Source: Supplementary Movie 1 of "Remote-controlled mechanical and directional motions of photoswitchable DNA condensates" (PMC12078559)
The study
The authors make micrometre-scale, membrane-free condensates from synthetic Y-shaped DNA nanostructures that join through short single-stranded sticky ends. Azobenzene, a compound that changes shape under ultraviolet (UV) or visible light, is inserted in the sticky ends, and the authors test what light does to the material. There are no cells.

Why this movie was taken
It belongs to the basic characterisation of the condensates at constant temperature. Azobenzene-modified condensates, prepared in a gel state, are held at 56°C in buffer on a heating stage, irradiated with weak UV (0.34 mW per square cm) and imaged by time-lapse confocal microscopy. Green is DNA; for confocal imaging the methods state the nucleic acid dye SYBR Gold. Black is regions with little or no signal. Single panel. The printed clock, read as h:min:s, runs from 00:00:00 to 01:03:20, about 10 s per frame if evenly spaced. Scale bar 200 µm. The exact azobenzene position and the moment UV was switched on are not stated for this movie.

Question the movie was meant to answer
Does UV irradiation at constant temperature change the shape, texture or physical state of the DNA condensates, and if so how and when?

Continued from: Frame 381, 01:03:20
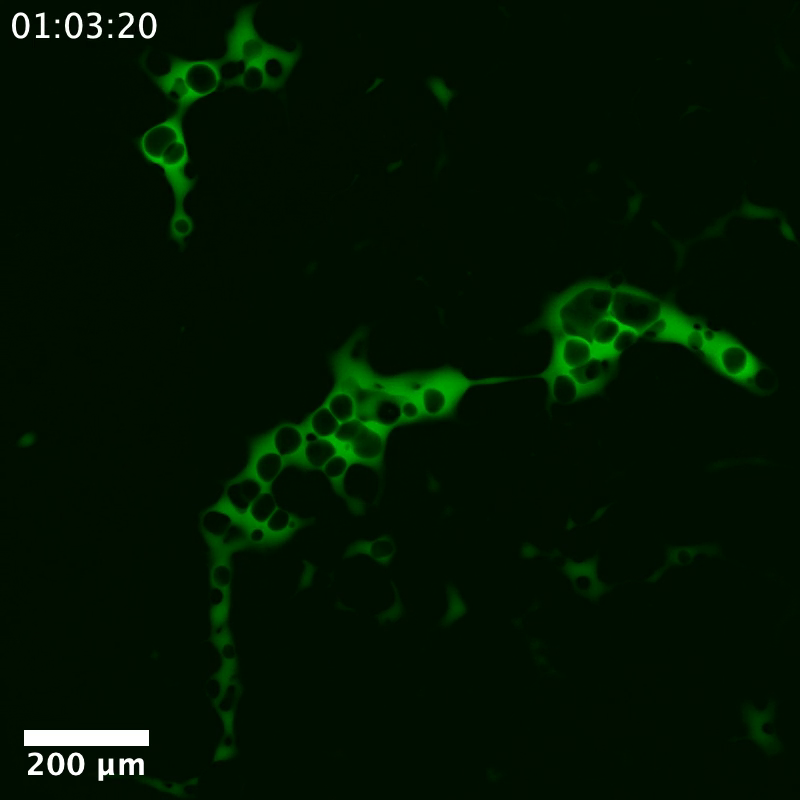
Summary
Y-shaped DNA motifs join through reversible sticky-end bonds, whose lifetimes determine whether the material is a gel or a liquid. At 00:00:00, ragged clumps held in a porous network look like arrested bonding. Their texture changes from the first 20 seconds; by about 2-3 minutes the clumps blur together, and by 6:40 they have fused into smooth bands. The bonds now probably exchange fast enough for surface tension to drive flow.

From about 3:20-4:40 new DNA-poor pockets open inside continuous DNA, and until about 26:20 they grow and merge until the DNA resembles a wet foam. Water may be drawn in by trapped free motifs, or rearranging motifs may be expelling buffer. Pockets also deflate, each typically over several minutes: first mainly in small structures from about 20:00, by 42:20 in thick arms, and by 01:03:20 in the largest compartments, so buffer is probably leaking out.

The large-scale layout persists, consistent with high viscosity and edges held on the glass. However, outlines draw in, and the surviving bridge thins from about 40 to under 10 µm. The in-plane SYBR Gold signal falls by about four-fifths, and by over nine-tenths in small isolated pieces. Bleaching and changes in depth contribute, but partial dissolution is likely; dark surroundings do not argue against it.

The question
The movie answers this partly. It clearly shows when and how the condensates change: a clumpy gel at 00:00:00 becomes a smooth, fused liquid by 6:40, already with small pockets, is foamy at 26:20, and is partly drained at 50:20 and 01:03:20. Fusion, rounding and strand breakage support a gel-to-liquid change, which is also how the authors title the movie, although no measurement of molecular exchange confirms it. The jump between 10:00 and 10:20 affects the whole field and is probably a refocus or pause, so it should not be used for timing.

The movie does not show that UV causes the change. Weakening of the sticky ends by cis-azobenzene fits, but UV onset is unstated, no untreated period is identified, and there is no unirradiated 56°C control. Thermal relaxation or UV damage could also contribute: other Y-motif DNA passes from gel to liquid to dispersed motifs on warming alone [PMC10044877].

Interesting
1. The DNA liquid makes its own buffer-rich pockets, even far from edges (about 4:00-26:20). I am confident they form and grow, but unsure why. Before 10:00 their radius grows at roughly 20-35 nm per second, close to pockets swollen by trapped DNA fragments in enzyme-cut nanostar droplets [PMC10275875], which favours osmosis without proving it; tighter packing of motifs remains possible. Three-dimensional imaging of total DNA volume, combined with varied salt or an added inert polymer, could separate these.

2. Thin DNA films keep neighbouring pockets apart for tens of minutes, and adjacent compartments can deflate one after another while their shared film survives (50:20, 01:03:20). The outer shell may leak first. I am moderately sure, because single-plane imaging hides breaches above or below. Fluorescent dextran in the buffer would reveal when each pocket opens.

3. Small peripheral pieces dim and shrink more than large bodies throughout the hour. By the end the isolated rod keeps about 4% of its signal, against 20-27% for the large networks. Uniform bleaching cannot give that difference, so small pieces may be dissolving, perhaps feeding larger ones, but flattening or drifting out of focus could explain it. My confidence is moderate to low. Covalently labelled motifs, full z-stacks and a dark control would test this.

